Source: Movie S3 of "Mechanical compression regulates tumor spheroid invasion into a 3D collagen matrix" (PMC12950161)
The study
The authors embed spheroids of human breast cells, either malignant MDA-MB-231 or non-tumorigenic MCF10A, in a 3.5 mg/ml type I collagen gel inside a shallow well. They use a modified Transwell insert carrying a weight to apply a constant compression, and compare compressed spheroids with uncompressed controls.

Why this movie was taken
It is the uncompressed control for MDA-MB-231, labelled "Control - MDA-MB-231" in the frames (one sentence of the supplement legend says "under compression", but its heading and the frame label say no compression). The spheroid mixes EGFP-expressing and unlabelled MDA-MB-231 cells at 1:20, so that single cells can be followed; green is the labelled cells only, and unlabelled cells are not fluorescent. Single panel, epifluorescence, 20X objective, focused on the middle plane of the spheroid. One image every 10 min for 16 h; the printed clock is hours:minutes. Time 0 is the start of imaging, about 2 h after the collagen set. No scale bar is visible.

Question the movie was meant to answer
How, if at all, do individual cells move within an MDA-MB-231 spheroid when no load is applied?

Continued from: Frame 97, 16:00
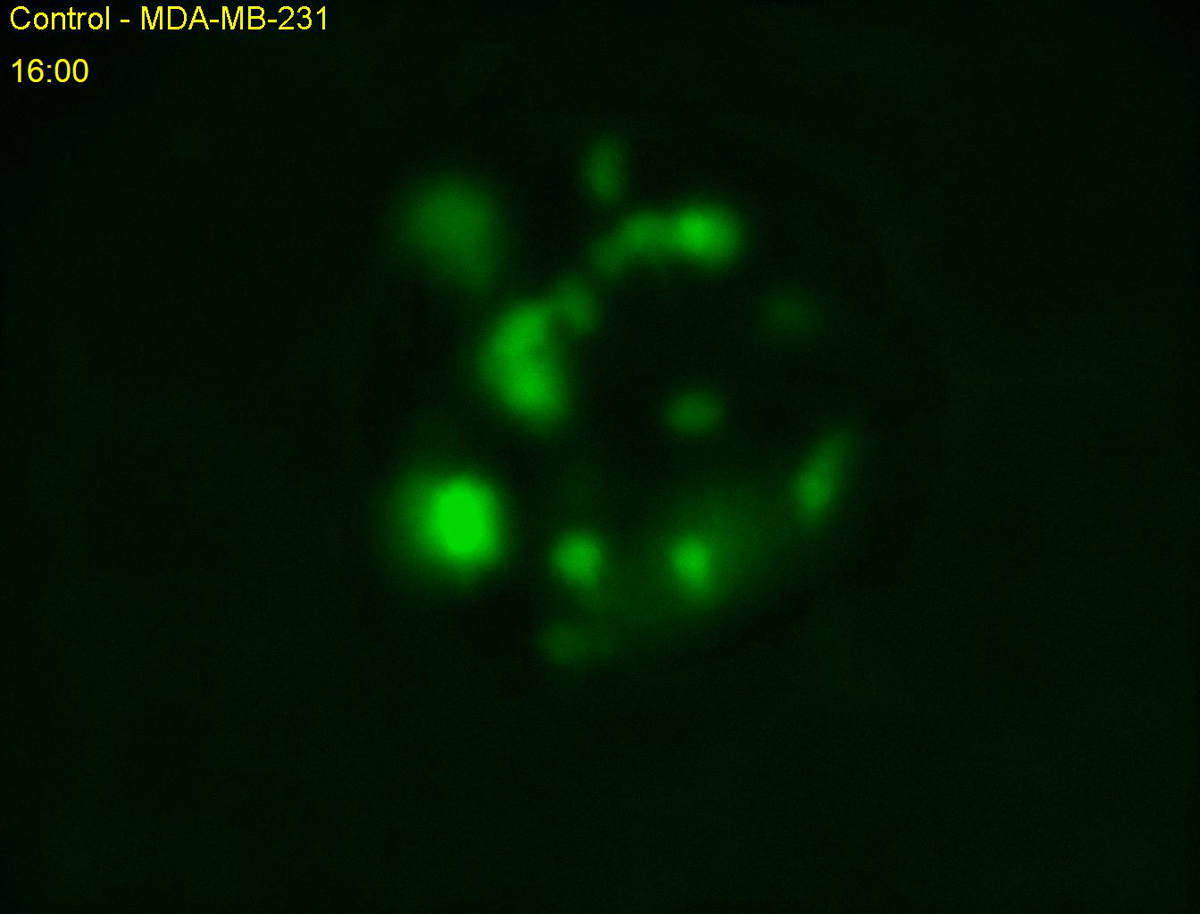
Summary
A spheroid of MDA-MB-231 cells, probably held by weak contacts, lets its members move one by one. In the first 40 minutes the labelled cells mainly change shape. From about 01:30 their bodies shift, and by 02:40 touching neighbours slide past each other while the border advances into the gel by about 4% of the radius. By 03:50 an interior cell has moved about a body width toward the dark core, then it stalls there for the remaining 12 hours. Between 04:00 and 07:00 a small marginal cell moves a body width inward, and at 06:50 another transfers from the border, leaving a temporary remnant. Apparent withdrawals at 08:50 and 13:20 are less certain, because two cells probably share that outline. The small cell then loses its EGFP within 20 minutes, by 10:00, and probably dies. Many other movements reverse. The bright pair collapses into one sphere between 13:20 and 13:50 and later loses that shape without visible division.

Actin protrusion, myosin-driven rear retraction and a yielding surround of unlabelled cells probably drive this, although none was measured. Some apparent movement and fading is likely travel in depth, and the fading shared by all cells after 13:20 is a change in illumination. No labelled cell clearly enters the collagen by 16:00.

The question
Without load, individual MDA-MB-231 cells do move within the spheroid. They stretch, slide and retract independently, with short, uneven and often reversible displacement. There is no shared rotation, and the only collective motion is the slight outward spread of the border. The movie answers the question partly. Local motion is clear from the bright pair's change between 00:00 and 02:40, the core-edge cell's approach by 03:50 and the marginal transfer at 06:50, while that core-edge cell in nearly the same place at 13:20 and 16:00 shows how little some travel. Speed and persistence remain uncertain because there is one spheroid, one plane, overlapping cells and common drift. The effect of compression cannot be judged from this control alone; in the paired movie of a compressed spheroid, labelled cells lie in the collagen by about 05:20, which never happens here.

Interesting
Some marginal cells move inward and none enters the gel, although the border as a whole spreads outward. Cells may find neighbours easier to penetrate than dense collagen, or follow an internal cue. I am moderately sure of two transfers but unsure of a bias, given so few cells. Three-dimensional tracking in collagens of different density, with and without protease inhibition, would test this.

The small marginal cell vanishes between 09:40 and 10:00 without leaving a blur, unlike a neighbour that slowly blurs but keeps most of its signal. Rupture is my favoured cause, with moderate confidence. A membrane-impermeant DNA dye and deeper stacks would separate death from a fast move in depth.

The collapse at 13:50 conserves most of the pair's EGFP, so it could be two cells piling up, one lobed cell contracting, or a hidden division. The collapse is fairly certain, its cause is not. Histone and myosin reporters imaged in depth, below saturation, would resolve it.

